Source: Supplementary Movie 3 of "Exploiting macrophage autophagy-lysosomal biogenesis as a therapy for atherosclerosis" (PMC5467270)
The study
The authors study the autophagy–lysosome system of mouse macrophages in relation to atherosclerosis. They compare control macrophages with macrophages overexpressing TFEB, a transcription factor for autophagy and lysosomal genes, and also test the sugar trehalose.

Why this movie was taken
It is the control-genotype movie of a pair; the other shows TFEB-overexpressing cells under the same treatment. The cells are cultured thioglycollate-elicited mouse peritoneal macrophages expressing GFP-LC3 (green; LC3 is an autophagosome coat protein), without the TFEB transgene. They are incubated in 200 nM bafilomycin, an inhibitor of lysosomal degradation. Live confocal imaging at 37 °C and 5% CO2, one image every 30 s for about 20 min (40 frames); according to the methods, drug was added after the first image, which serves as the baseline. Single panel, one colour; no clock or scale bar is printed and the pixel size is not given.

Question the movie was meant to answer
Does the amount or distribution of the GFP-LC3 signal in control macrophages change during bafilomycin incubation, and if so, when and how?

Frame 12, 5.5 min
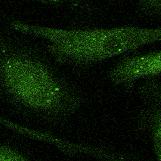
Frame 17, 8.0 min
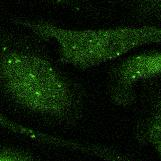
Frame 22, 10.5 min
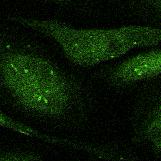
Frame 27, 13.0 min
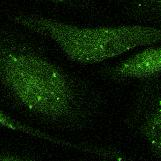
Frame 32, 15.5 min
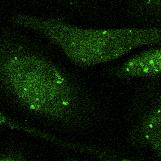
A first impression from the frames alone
LC3 puncta accumulate in two steps separated by a plateau, nearly together in separate cells. Frames: puncta area rises at about 5.5-7.5 min, stays level to about 13 min while foci rearrange, then rises again from about 13.5 min in the oval and spindle cells, with bright foci in the partly visible cell over the same period. Knowledge: steady formation with a simple clearance block predicts one smooth rise. Inference: the steps could be separate events, such as early unquenching of GFP in existing autolysosomes followed by real build-up of LC3 membranes, or a later induced formation step (for example via mTORC1 or TFEB signalling after lysosomal stress). Focus drift could also impose shared steps, so this remains unproven.

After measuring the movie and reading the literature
Autophagy spots build up unevenly in single cells
In mouse immune cells given a drug that blocks their recycling compartments, glowing autophagy spots rose, paused and rose again in 2 of 4 cells in one film, but the shared two-step timing did not recur in the two other films with this drug, and its cause is untested.

Not testable here, and stated first: there is no z-stack, pH probe, red reference or pathway inhibitor, so no mechanism for the steps can be shown. The test for repetition came out against the claim: 0 of 2 other bafilomycin movies share the two-step rise.

Bafilomycin stops lysosomes from degrading autophagosomes, so LC3 spots should pile up. The reader saw two steps, nearly together in separate cells. I find that shape in 2 of 4 cells. The oval cell's spot area goes 23 to 104 pixels in frames 12-16, sags to about 65, then reaches 208. The small bright cell on the right goes 17 to 34, stays level, then reaches 139. The shape holds at four thresholds. The spindle cell is weak and the lower-right cell has no first step, so the claim does not hold for the set of cells the reader named.

I first suspected focus. Several cells shrink in section and the field dims early, then partly recover just as step one occurs, and early area and spot changes correlate in two cells. A direct test went against this: the extra section area predicts 28 spot pixels in the oval cell, not 104; earlier frames with the same section area had 1-6; and the correlations are not significant when traces are shifted in time. Focus or cell height may shape the curve but does not account for step one through section size. A depth change at equal area stays possible.

Elsewhere, a TFEB cell in Movie 4 pauses at 10-12.5 min while its neighbour climbs on. Movie 8 has a step-like bump near 6 min, which favours the reader's first step, but no plateau and second rise. DMEM movies stay low; starved cells in PBS rise after a lag without bafilomycin.

The paper plots averages of 10 or more cells. Fig 2f is flat to about 5 minutes, then accelerates; Fig 7d and Supplementary Fig 7f climb with only small wobbles. This very movie is a montage in Supplementary Fig 2d. Steps are not described.

The nearest outside paper I opened, PMC4172826, covers bafilomycin, cell variability and mTOR feedback over hours. What is left as new is a pause in two cells of one movie. The likeliest reading is ordinary, irregular build-up of a few spots per cell. Unquenching followed by build-up, or a second wave, is not excluded but has no direct support.

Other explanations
(1) Focus or cell-height change alone makes step one and the plateau: about 20%. This was my first choice and I lowered it. For: timing; 2-min area and spot changes correlate 0.61 (oval) and 0.51 (right) in frames 1-26 versus 0.15 and 0.17 later. Against: a check (predicted 28, seen 104; area-matched frames nearly empty; shift test not significant; right cell correlation falls to 0.17 at 1-min lag); fixed core of the oval cell gains spots 23 -> 75; spindle correlation is negative. A depth change at equal area remains possible.
(2) Unquenching of GFP in existing autolysosomes, then true build-up: about 8%. Plausible from GFP pH sensitivity (established knowledge). Untested: no pH or red reference. PBS cells also show a delayed rise without bafilomycin, so the late rise need not follow unquenching.
(3) Second wave from lysosomal stress via mTORC1 or TFEB: about 4%. Published mTOR feedback under bafilomycin was assayed at 0.5 h and later; untested at 13 min.
(4) No real rise: about 3%. Against: DMEM movies, Fig 2f.

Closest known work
PMC5467270 (source; opened): same cells, drug and rise; averages, no steps. 
PMC4172826 (opened passages): nearest outside paper; model and data on vesicles under bafilomycin with cell-to-cell variability and mTOR feedback; differs in cell lines (MCF7, HeLa) and hour scale. 
PMC6116198 (opened passages): single-cell autophagosome pools after saturating bafilomycin in MEFs; hour scale. 
PMC8632316 (listing only, not opened): LC3-II accumulation with bafilomycin in thioglycollate-elicited macrophages. 
Left as new: only a minute-scale pause in 2 of 4 cells of one movie. Eight searches of titles and abstracts of open papers showed no such report; that is not proof of absence.

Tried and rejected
Splice, duplicate or saturation: rejected. Bleaching: cytosol median nearly steady after frame 13, rejected for the second rise. Focus as the main cause: proposed first, then weakened by area-matched frames, constant-density prediction and circular-shift test. New foci versus growth of old foci in step two: undecided; oval maxima go 7 to 13 while intensity per focus about doubles, and clusters merge. Spot measure finds the visible late foci and stays low in DMEM. Movie 4 and 8 masks are static and cells move, so their per-cell traces are rougher.

